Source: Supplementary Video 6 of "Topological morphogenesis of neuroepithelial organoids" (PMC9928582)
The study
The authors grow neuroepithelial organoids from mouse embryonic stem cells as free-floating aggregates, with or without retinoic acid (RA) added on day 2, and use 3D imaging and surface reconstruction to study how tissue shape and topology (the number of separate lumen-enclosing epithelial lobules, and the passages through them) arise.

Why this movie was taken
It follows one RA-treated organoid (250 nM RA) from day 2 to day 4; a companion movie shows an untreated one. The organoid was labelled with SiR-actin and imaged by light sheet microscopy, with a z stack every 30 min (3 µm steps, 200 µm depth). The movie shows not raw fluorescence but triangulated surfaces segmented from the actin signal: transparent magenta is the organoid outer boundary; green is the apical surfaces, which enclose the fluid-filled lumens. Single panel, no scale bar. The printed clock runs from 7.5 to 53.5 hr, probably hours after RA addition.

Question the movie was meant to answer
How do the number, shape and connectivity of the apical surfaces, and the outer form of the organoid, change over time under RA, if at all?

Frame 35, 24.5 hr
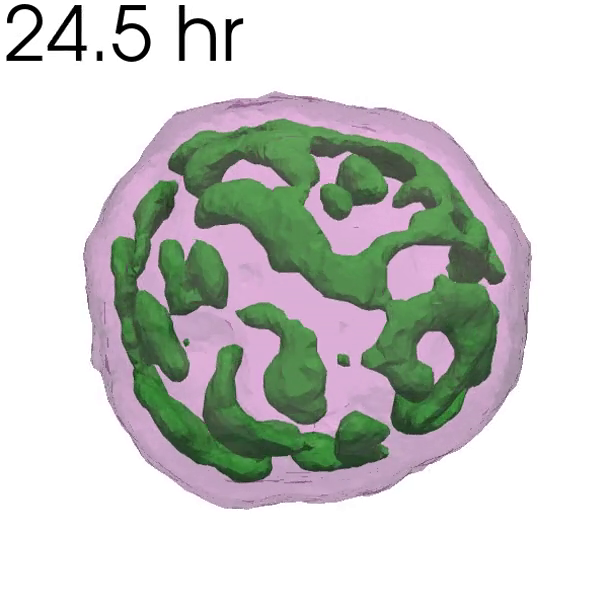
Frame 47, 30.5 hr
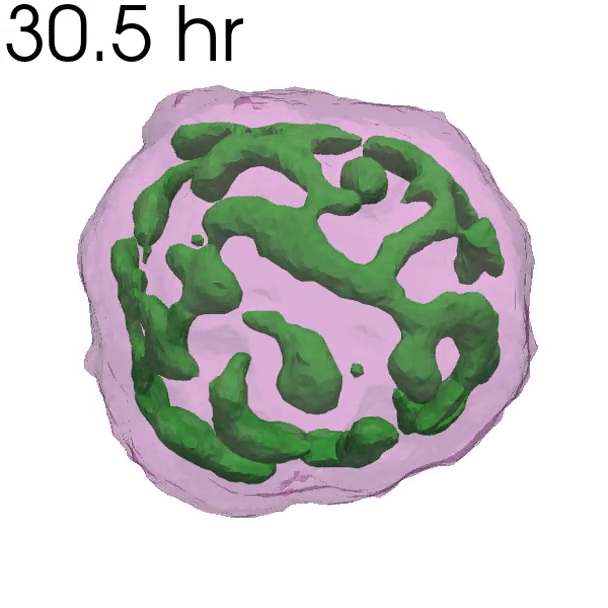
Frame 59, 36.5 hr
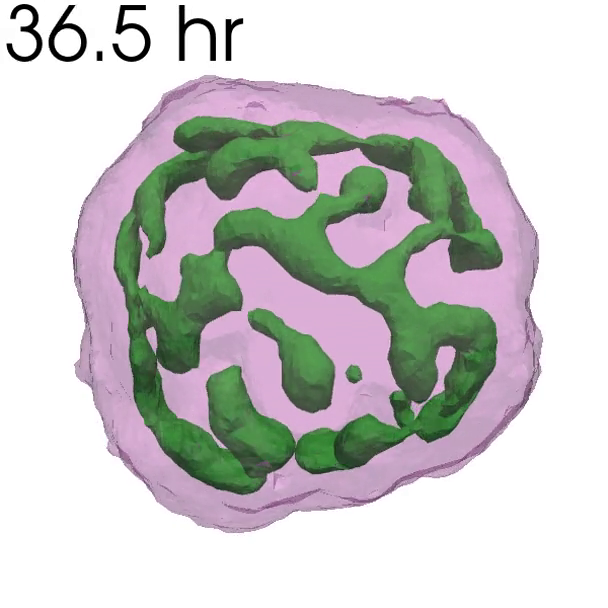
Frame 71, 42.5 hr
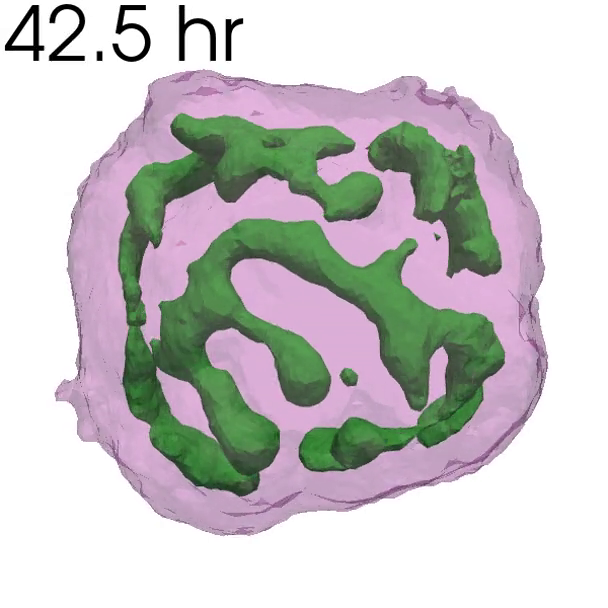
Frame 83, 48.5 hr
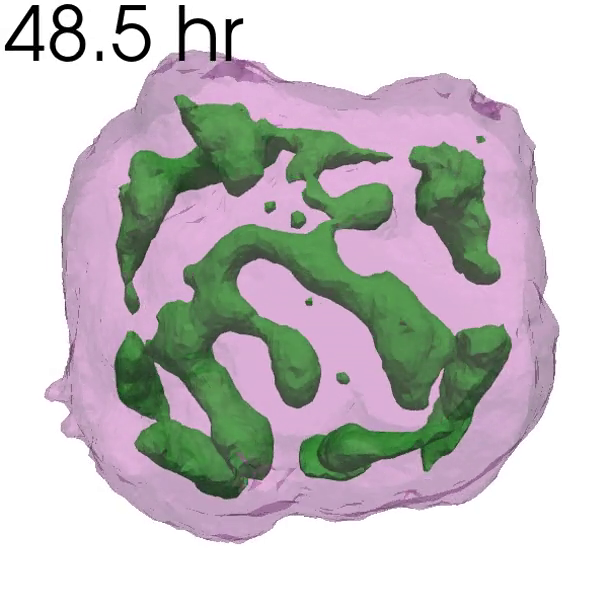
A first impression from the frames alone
A second lumen transfer, from the periphery to the centre, with the steps in the opposite order. Seen: at 30.5 hr the finger is continuous with the lower strip. The strip is pinched at 32–33.5 hr and parted by 35 hr, and the finger then meets the central body about 39.5 hr and merges broadly by 42.5 hr. The earlier notes record these events separately; together they form another partner exchange. Here fission precedes fusion by hours, whereas the side arm's return to the arc had fusion before fission. Inference: exchange may be a general mode of remodelling under RA, and fission and fusion need not be mechanically coupled.

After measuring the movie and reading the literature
Lumen finger swaps partners; order was misread
In one retinoic-acid-treated organoid, a finger-shaped lumen lost a narrow link to a neighbouring edge lumen and later joined the central lumen for good, but brief thin contacts with the new partner appeared before the old link was clearly lost, so this one event is not a clean "break first, join later".

The test that would settle this, 3D stacks showing open cavities, could not be run, and everything below is one event in one organoid.

A lumen here does change neighbours as drawn. The finger at the lower left meets the lower strip through a narrow junction at 28.5-30.5 hr, which creases at 31 hr and is clearly open from 34.5 hr. Its other end joins the left/central body for good at 39.5 hr and widens by 42.5 hr. Two mesh-only videos of the same organoid show the same sequence, so the late break and join are not just one surface hiding another.

The proposed order is too simple. Between 32.0 and 34.5 hr, thin bridges link finger and body in 3 of 6 frames, before the clear gap in the strip, then vanish until 39.5 hr. The raw actin projection, Video 4, shows the same organoid in mirrored, turned view; the movies match by printed clock, since a satellite lumen joins the finger at 23-24 hr in both. There, a finger-to-body thread rises at about 30.5 hr, peaks at 31-32 hr, nearly disappears at 37 hr, and returns as a widening link from 38.5-39 hr. The finger-to-strip signal falls at about 34-35 hr. So first contact with the new partner came before loss of the old one, while the lasting join came after it.

Some measurements cut against even this. The thread's fading leaves room for a non-luminal contact followed by a true break-first exchange. Finger-to-strip signal was also low at 23-25 hr, when the mesh showed contact. One control pair of parallel lumens exceeds the thread's peak at 35-38.5 hr through blur. The mesh threshold and voxels near 3 um can make one-voxel necks flicker.

The wider inference, that exchange is a general mode under RA with uncoupled break and join, is untested. No exchange was found in the one untreated organoid, which also sheds edge pieces late, so breakage in these meshes is not limited to RA; loss of deep signal could contribute.

The paper shows a trans join through a thin neck. It does not name fission in the passages read, yet plots a late rise in RA lobule number and a fall in genus, and its counters are net. Papers opened on other organoids report lumen fusion, not exchange, in the passages read. I judge this an ordinary trans fusion with neck loss. What remains new is small: a thin contact that came and went hours before the lasting join.

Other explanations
1. Threshold/voxel effect (about 0.2): the mesh is the highest class of 4-class multi-Otsu with voxels about 2.76-3.00 um. One-voxel necks flicker (f50-55), and finger and strip may have touched without ever sharing a cavity; the strip side is dim and blurred in Video 4. It does not explain the lasting gap or the lasting wide join.
2. True fission-first exchange, the reader's reading (about 0.12): for, the durable gap leads the durable join by about 5 hr and the thread fades between them; against, earlier bridges and thread. It stands only if the early contacts are non-luminal.
3. Pure depth overlap (about 0.03): against, mesh-only videos show tips meeting and then a white gap, and the raw signal falls at about the same clock time.

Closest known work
Nearest: PMC9928582 (source, opened). Same organoid; trans fusion through a thin neck is reported and late rise in lobule number plotted. Left over: the frame-by-frame account of one finger losing one neighbour and gaining another. 
PMC12238380 (opened in passages): lumens nucleate then fuse to one, by pressure or cell motion; no partner exchange in passages read. 
PMC12807866 (opened in passages): pancreatic organoid lumens connect into a network and lumen shape can be reversed; no tracked exchange in passages read. 
PMC12390842 (opened in passages): light-sheet tracking of lumen fusion in brain organoids; tracker allows up to 2 children and 2 parents, but only fusion counts in passages read. 
PMC4401649 (abstract only): vessel pruning by lumen collapse and contact resolution; a different tissue.

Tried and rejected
2D mask neck width in the main movie: lumens overlap in projection, so everything connects; rejected. First raw bottleneck run: a strip seed fell outside its polygon in some frames and frame numbers were wrongly taken as equal; replaced by checks. One registration script printed nothing; the next had a flat optimum, so landmarks were used. Projected component counts rise late in the RA movie (4 at f69 to 7-9 at f77-93) but are not 3D counts. Matching Video 4 to Video 6 by frame index: rejected for clock time. Six searches found no direct match; absence is limited to this index.

